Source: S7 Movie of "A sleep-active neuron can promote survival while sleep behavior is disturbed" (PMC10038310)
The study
The authors express mutant, constitutively open ion channels in RIS, a single neuron that is active during sleep in the nematode Caenorhabditis elegans, to lower or raise its activity. They then measure neuron activity, movement, sleep behaviour and survival of starvation.

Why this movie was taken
It is the wild-type reference, paired with a movie of a strain carrying the sodium channel mutant unc-58gf in RIS. Worms without any transgene are on a growing (not starved) plate; the maintenance plates are nematode growth medium agar with E. coli OP50 as food. It is a single panel of plain greyscale light images from a Leica M125 stereomicroscope, with no fluorescent marker and no stated stimulus. Images were acquired at 2 Hz (0.5 s apart) and played at 4 frames per second; the file has 119 frames, so about 1 min if every acquired image was kept. No clock is printed. Scale bar 1 mm.

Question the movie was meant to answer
How do wild-type worms move and hold their bodies on a growth plate?

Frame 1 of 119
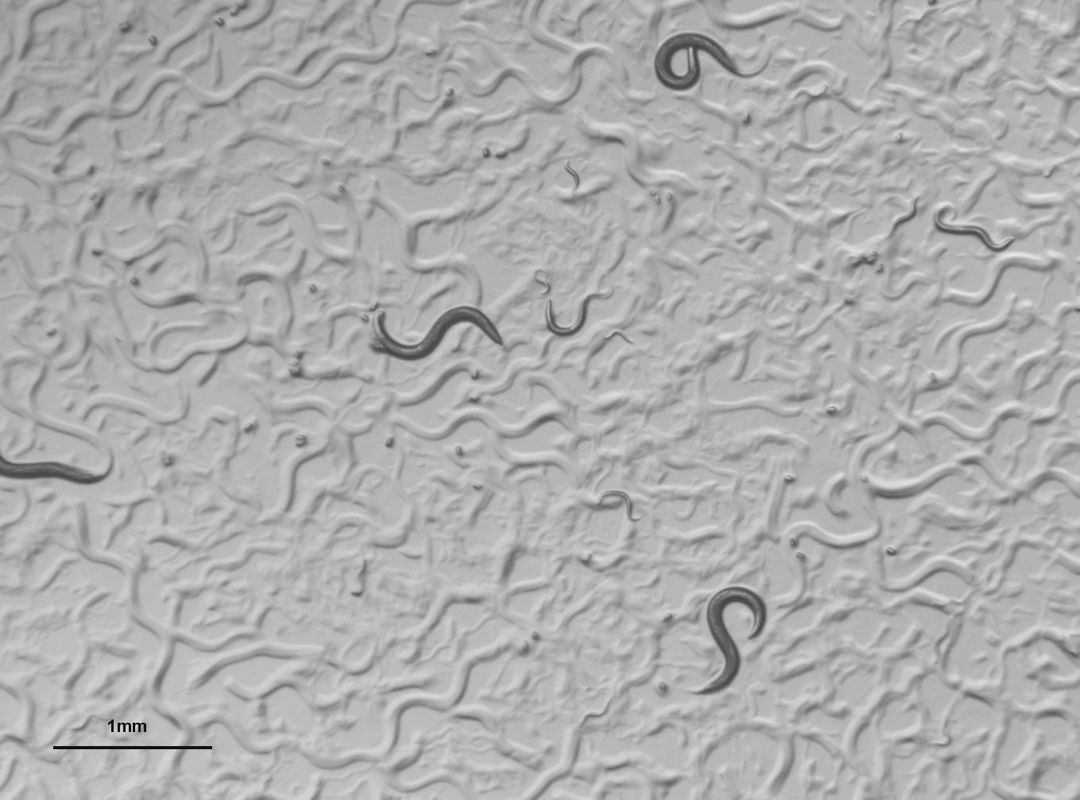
This is a well-fed, breeding population of wild-type C. elegans at mixed stages: four large, dark, adult-sized animals (one cut off by the field edge), several thinner larvae, and small ovals scattered over the lawn that are most likely eggs. Each worm lies on its side, so it bends dorsoventrally. From other work, cholinergic motor neurons contract body-wall muscle on one side while GABAergic motor neurons relax the opposite side; passing this alternation along the body makes the wave that pushes the worm against the agar. RIS, a single GABAergic and peptidergic interneuron, can halt this movement and promotes sleep, partly through FLP-11 neuropeptides. RIS is unmanipulated here, so these animals set the baseline of movement and posture for judging the unc-58gf strain.

The bodies are held in actively bent shapes rather than lying limp: one adult near the centre carries an S-shaped wave, another is hooked at one end, and a third is curled into a loop, possibly a deep reorienting turn. The sinuous grooves pressed into the bacterial lawn record earlier crawling by many animals. A single frame cannot show who is moving now, and any larva could be in moulting-associated sleep; the coming frames must separate crawling, pausing and quiescence.

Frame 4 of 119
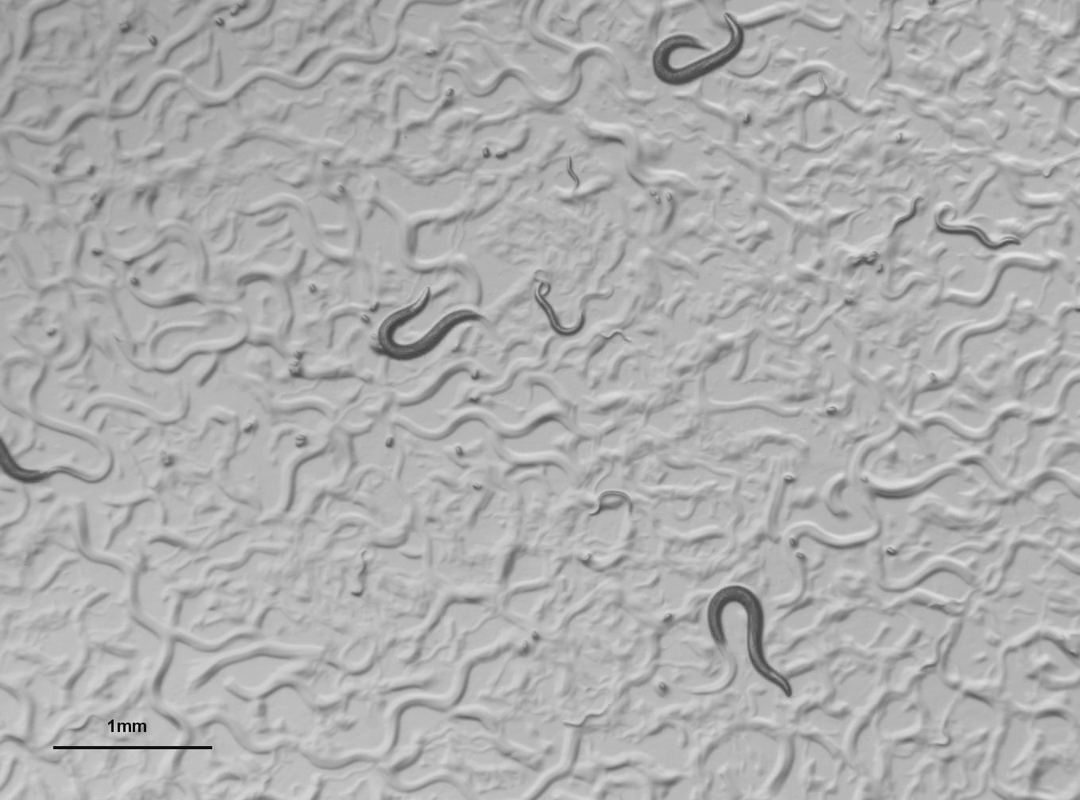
The well-fed worms are actively crawling: muscle bends travel along the body as it advances, so each segment follows the path of the one ahead. In about 1.5 s (assuming every acquired frame was kept), the lower adult threads its body through a bend that stays nearly fixed on the agar, covering roughly 0.4 mm, and its trailing end leaves an empty groove. That is about 0.25–0.3 mm/s, brisk for a worm on food. The adult at the field edge slides back along its track until only a short, tapered end remains in view.

The looped adult's leading end passes across its own trailing body and emerges on the far side, supporting the deep reorienting turn suggested earlier. The central adult sweeps into a sharp bend and turns back beside its own body. Such turns probably reflect strong one-sided muscle contraction.

The central larva advances about 0.1 mm and its front runs into a much smaller, coiled larva, which it starts to cross. The hooked larva farther right mainly swings its unhooked end, so it is not fully immobile, but this interval is too short to exclude sleep.

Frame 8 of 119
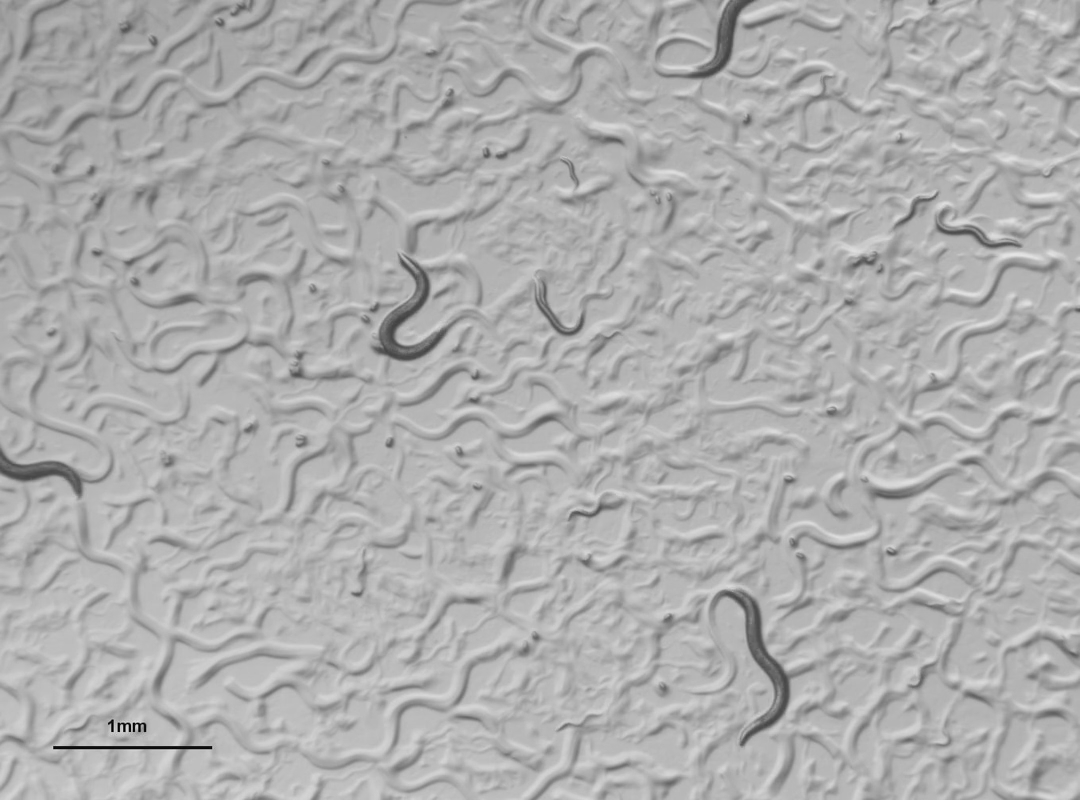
The wild-type adults keep crawling, and at least one switches direction. The adult at the field edge draws back slightly more, then slides out again by about 0.3 mm within 1.5 s, its visible end swinging off the old looped groove onto a new line. That end is tapered and dark almost to the tip, so it is probably the tail, and this re-entry is probably a reversal. In other work, AVA-type command interneurons drive backward movement and AVB-type ones forward movement, so the balance between them has probably shifted.

The central adult's head wavers briefly, then pushes on while its body still threads the sharp bend. The upper adult unwinds along its loop and partly off the field. The lower adult adds a fresh bend at its front while its tail leaves the earlier one, at roughly 0.2 mm/s.

The central larva nearly stalls, its front gaining only about 0.03 mm while it lies against the small larva it met; that larva uncoils and comes to lie along its flank. The contact may be what slows it. Another small larva lower in the field uncurls and advances. The right-hand hooked larva swings its free end while its hook stays put; 2 s cannot separate a pause from moulting sleep.

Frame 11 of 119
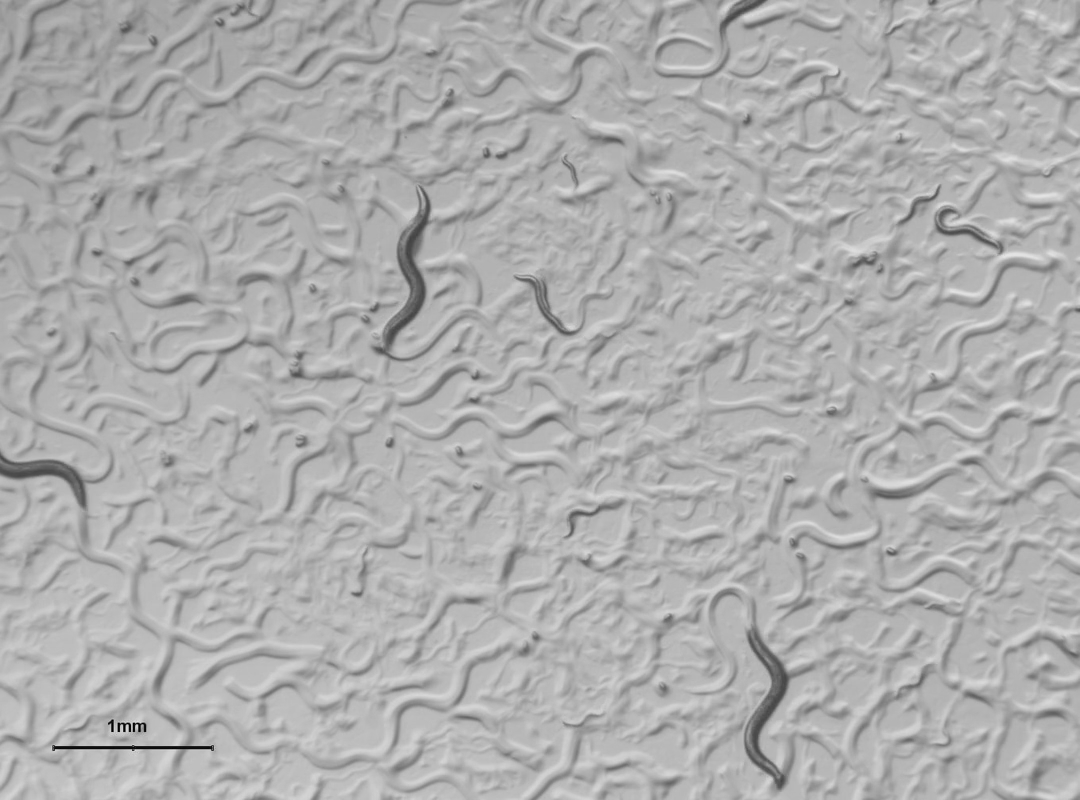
The wild-type adults in the open field have settled into sustained forward crawling, each steering with its head while the rest of the body follows. The central adult has left its sharp turn: its head bends to one side and then back as it advances about 0.4 mm in 1.5 s (roughly 0.3 mm/s), and its tail leaves the U-shaped bend as an empty groove. The lower adult likewise swings its head toward the opposite side at roughly 0.2 mm/s. These alternating head bends probably start each new body wave, with proprioceptive coupling between motor neurons helping to carry it tailward.

The adult at the field edge slides out by a further 0.15 mm, showing a fine whip-like tip as expected of a tail, then begins to draw back. Its probable reversal is thus ending after about 2.5 s.

The central larva resumes, pushing its front past the small larva at its flank, but crawls more slowly than the larger adults. The right-hand hooked larva withdraws its unhooked end by about 0.1 mm while its hook tightens, which suggests a short backward slip and argues against sustained sleep. Two smaller larvae barely shift; their state remains unresolved.

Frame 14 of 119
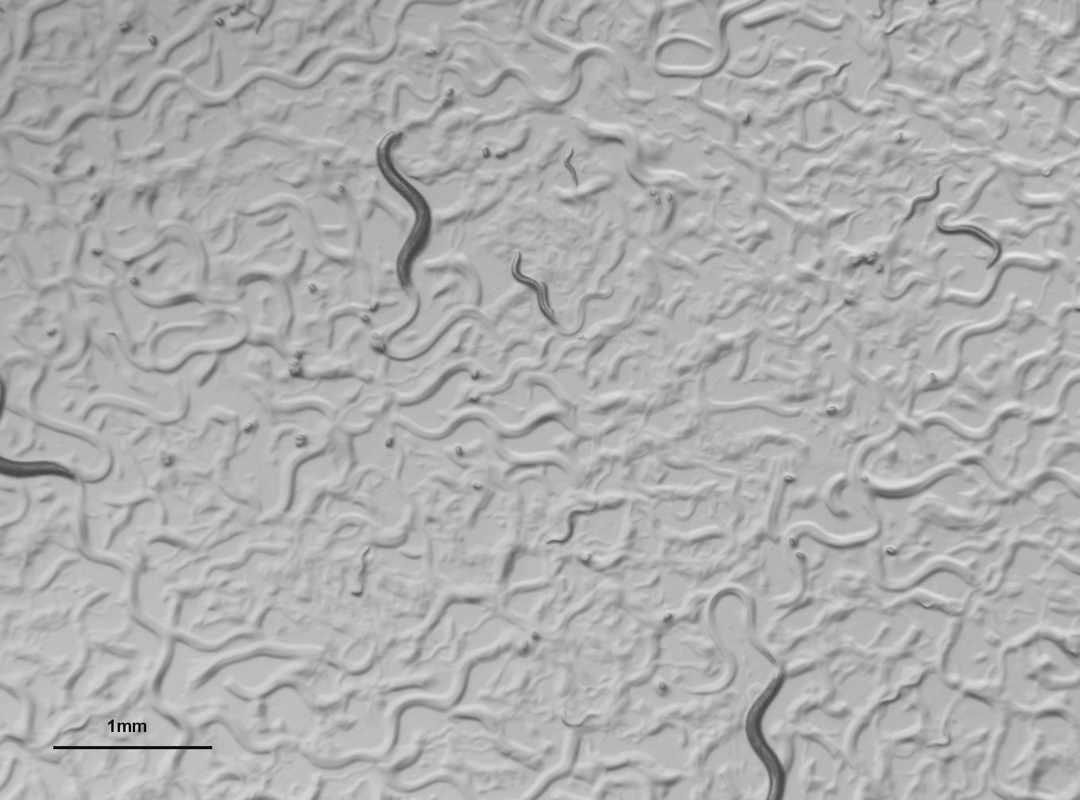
Wild-type locomotion continues as alternating bends, and the animals also change direction independently. The central adult bends its head to one side and then back to the other while advancing 0.4–0.5 mm, roughly 0.3 mm/s. Its older bends stay nearly fixed on the agar as its body slides through them, so the tail leaves an empty S-shaped groove. The lower adult keeps a similar pace and its front passes out of the field.

The adult at the field edge draws its tapered end back along the groove it has just made, as expected of a tail following renewed forward movement. Meanwhile a dark, bent stretch of a body bulges into view at the same edge, close by. It is probably this animal's front half curving round, which would make the sequence a reversal followed by a deep turn, though a second worm is possible.

The right-hand hooked larva slides forward out of its hook with the unhooked end leading, leaving that curve empty. After its short backward slip, this looks like a direction switch, and it further weakens the case for moulting sleep. One of the two smaller larvae now advances; the other mainly swings one end, perhaps probing in place.

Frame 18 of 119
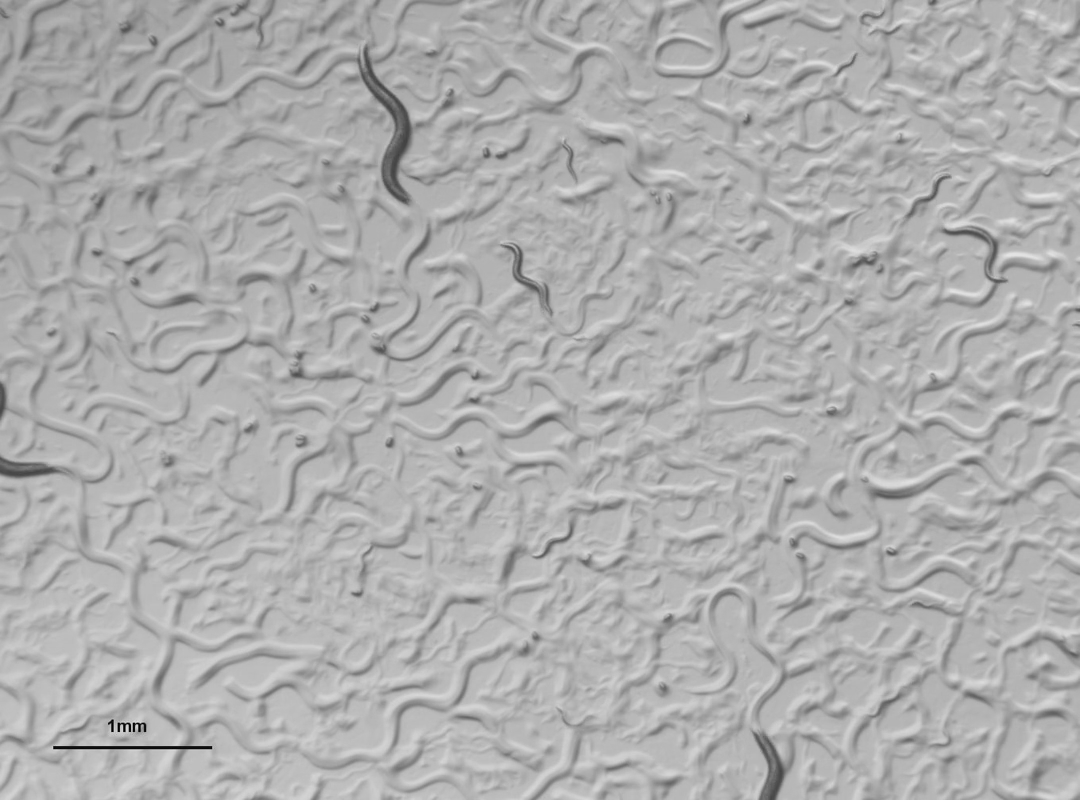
The central adult sustains one forward run, covering about 0.6 mm, more than half its body length, in 2 s (again about 0.3 mm/s). Its head straightens out of one bend, curls to the opposite side, then extends onward. The older bends slip back along the body, and the tail leaves them empty in the groove, as expected for a wave renewed at the head and relayed from segment to segment. The lower adult keeps to about 0.2 mm/s. The adult at the field edge nearly stops, its visible tip drawing back only slightly, so even well-fed wild-type animals pause, probably briefly.

The right-hand larva continues with its formerly unhooked end leading, which swings outward into a fresh bend. This makes a true direction switch more likely than a passing twitch. The central larva inches ahead at roughly 0.05 mm/s with its front end swinging, while a smaller larva below it crawls farther. Both are slower than the crawling adults, partly because smaller bodies make shorter waves.

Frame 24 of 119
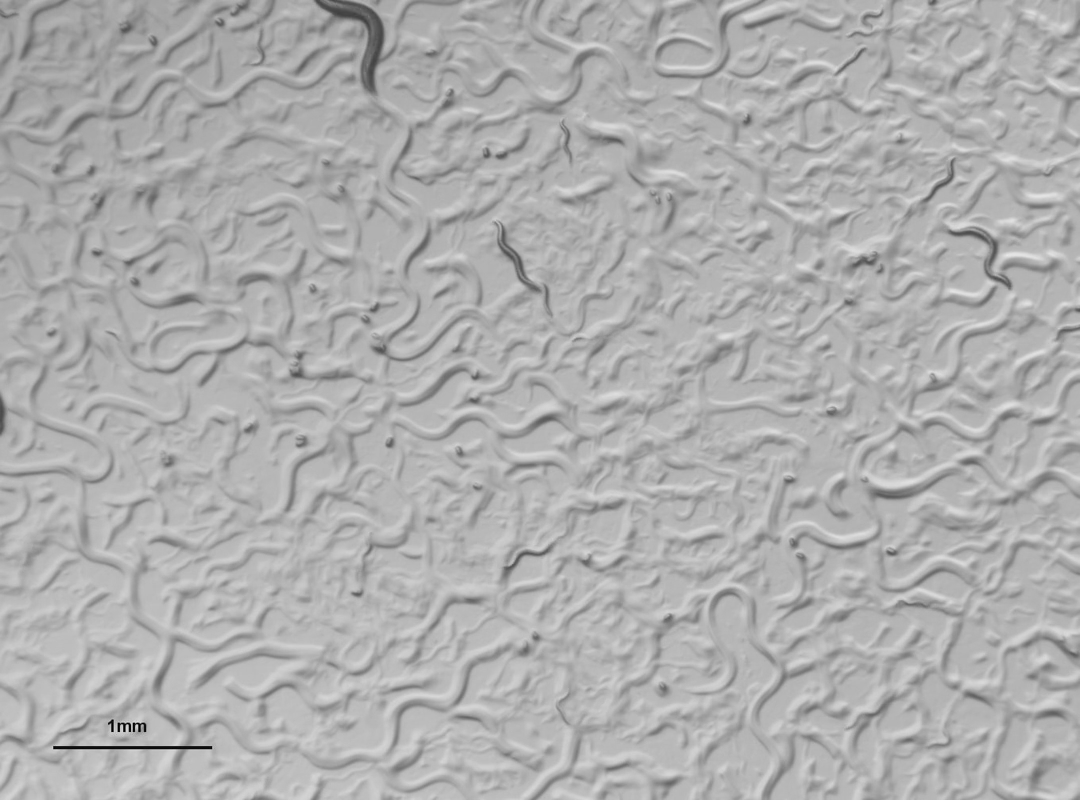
Wild-type animals keep up forward crawling, but each sets its own pace. Over about 3 s the central adult carries its run out of the field: its head bends sharply to the other side at the edge and the tail follows the same groove for roughly 0.7 mm. Its speed starts near 0.3 mm/s and eases in the last second, perhaps as drive to the forward circuit falls. The lower adult leaves too, at its earlier pace.

The near-stop of the adult at the other field edge was only a pause: within about 1.5 s its tapered end draws back out of view, leaving a narrow empty groove, most likely the tail following a forward-moving body. The bent stretch of body beside it stays at the edge.

The larvae are slow but awake by posture and movement. The central larva extends its front about 0.15 mm by flattening its bends. Its rear is hard to follow because the small larva it met still lies along it, but by the end that larva is being left behind. Smaller ones advance 0.1–0.2 mm. The right-hand larva moves only about 0.05 mm, holding its curve, so it dwells rather than lies limp.

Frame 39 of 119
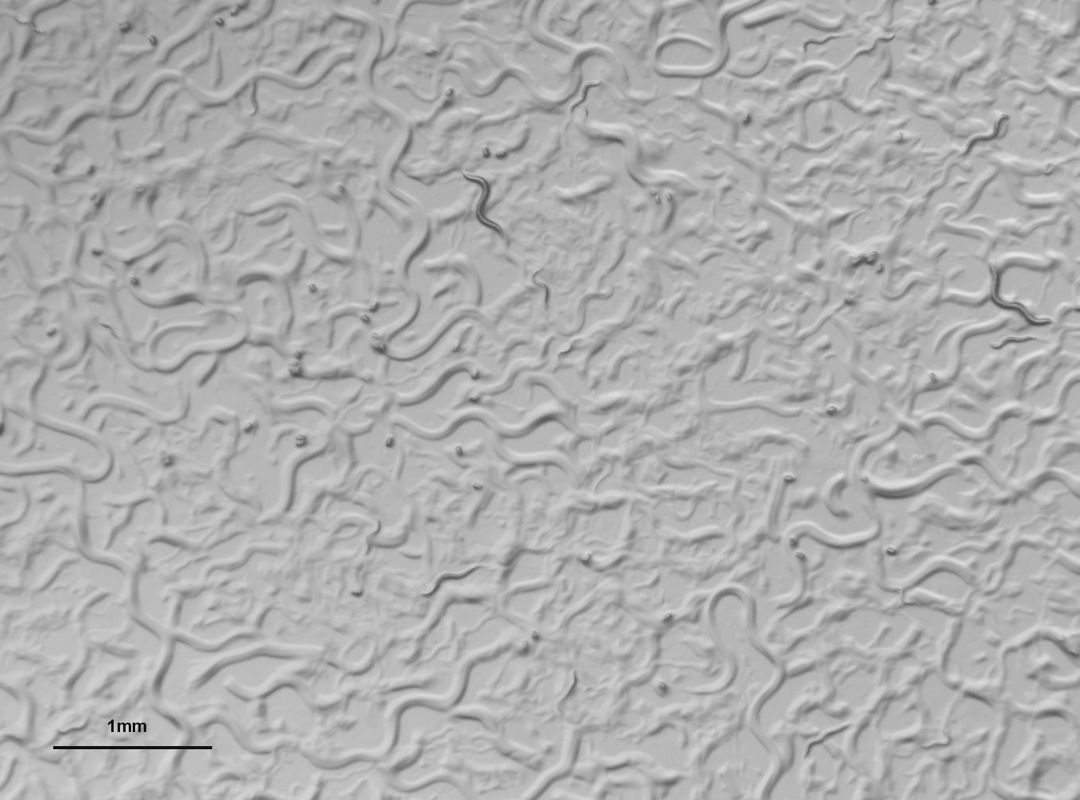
The wild-type larvae are awake and crawling: over about 7.5 s, every one that can be followed moves, though at uneven pace. The central larva gains only about 0.1 mm in the first half while its head swings from side to side, then 0.25–0.3 mm in the second, as new bends pass backward. It leaves behind the small larva that lay along its flank, which bends but stays near the meeting place. The right-hand larva ends its dwelling: its leading end bends one way, swings back, then extends about 0.3 mm while its tail follows through the corner. That rules out sustained sleep here. Several smaller larvae cover 0.3–0.45 mm.

The adult leaving at the upper edge nearly stops for 2–3 s, then resumes at roughly 0.2–0.3 mm/s and exits, so its slowing was transient. In other work, serotonin favours dwelling on food, PDF neuropeptide favours roaming, and RIS activity in the nerve ring accompanies brief slowing and stops in awake adults (PMC6736843); which acts here cannot be seen.

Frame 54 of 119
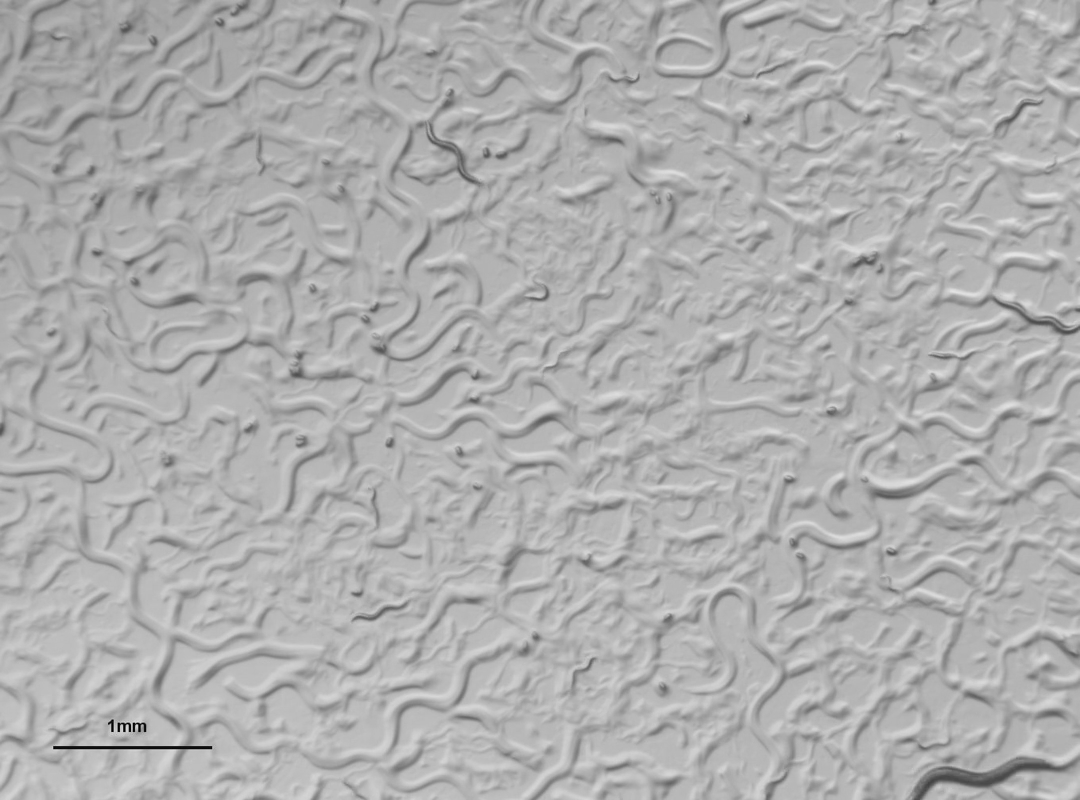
The wild-type larvae stay awake but mostly crawl slowly on food, while adult-style fast forward movement reappears as another large worm enters at the lower right corner. It advances at roughly 0.25–0.3 mm/s and bends its leading end sharply off course, the body following behind. It looks slimmer than the adults seen at the start, so it is probably a different, younger animal.

The central larva covers about 0.4 mm in 7.5 s, around 0.05 mm/s, slowing midway while its front swings sideways, then pushing on. The right-hand larva pulls its tail out of the corner within about 4 s, then holds nearly still at the field edge with bends intact. The small larva behind the central one curls into a tight U in about 2.5 s and largely keeps it for 5 s. Such stops probably reflect dwelling, but posture alone cannot settle this: in other work, activating RIS in awake adults also freezes the body in its bent shape with muscle tone kept (PMC6736843). Several other larvae crawl 0.2–0.5 mm meanwhile, so pausing is individual, not a shared response.

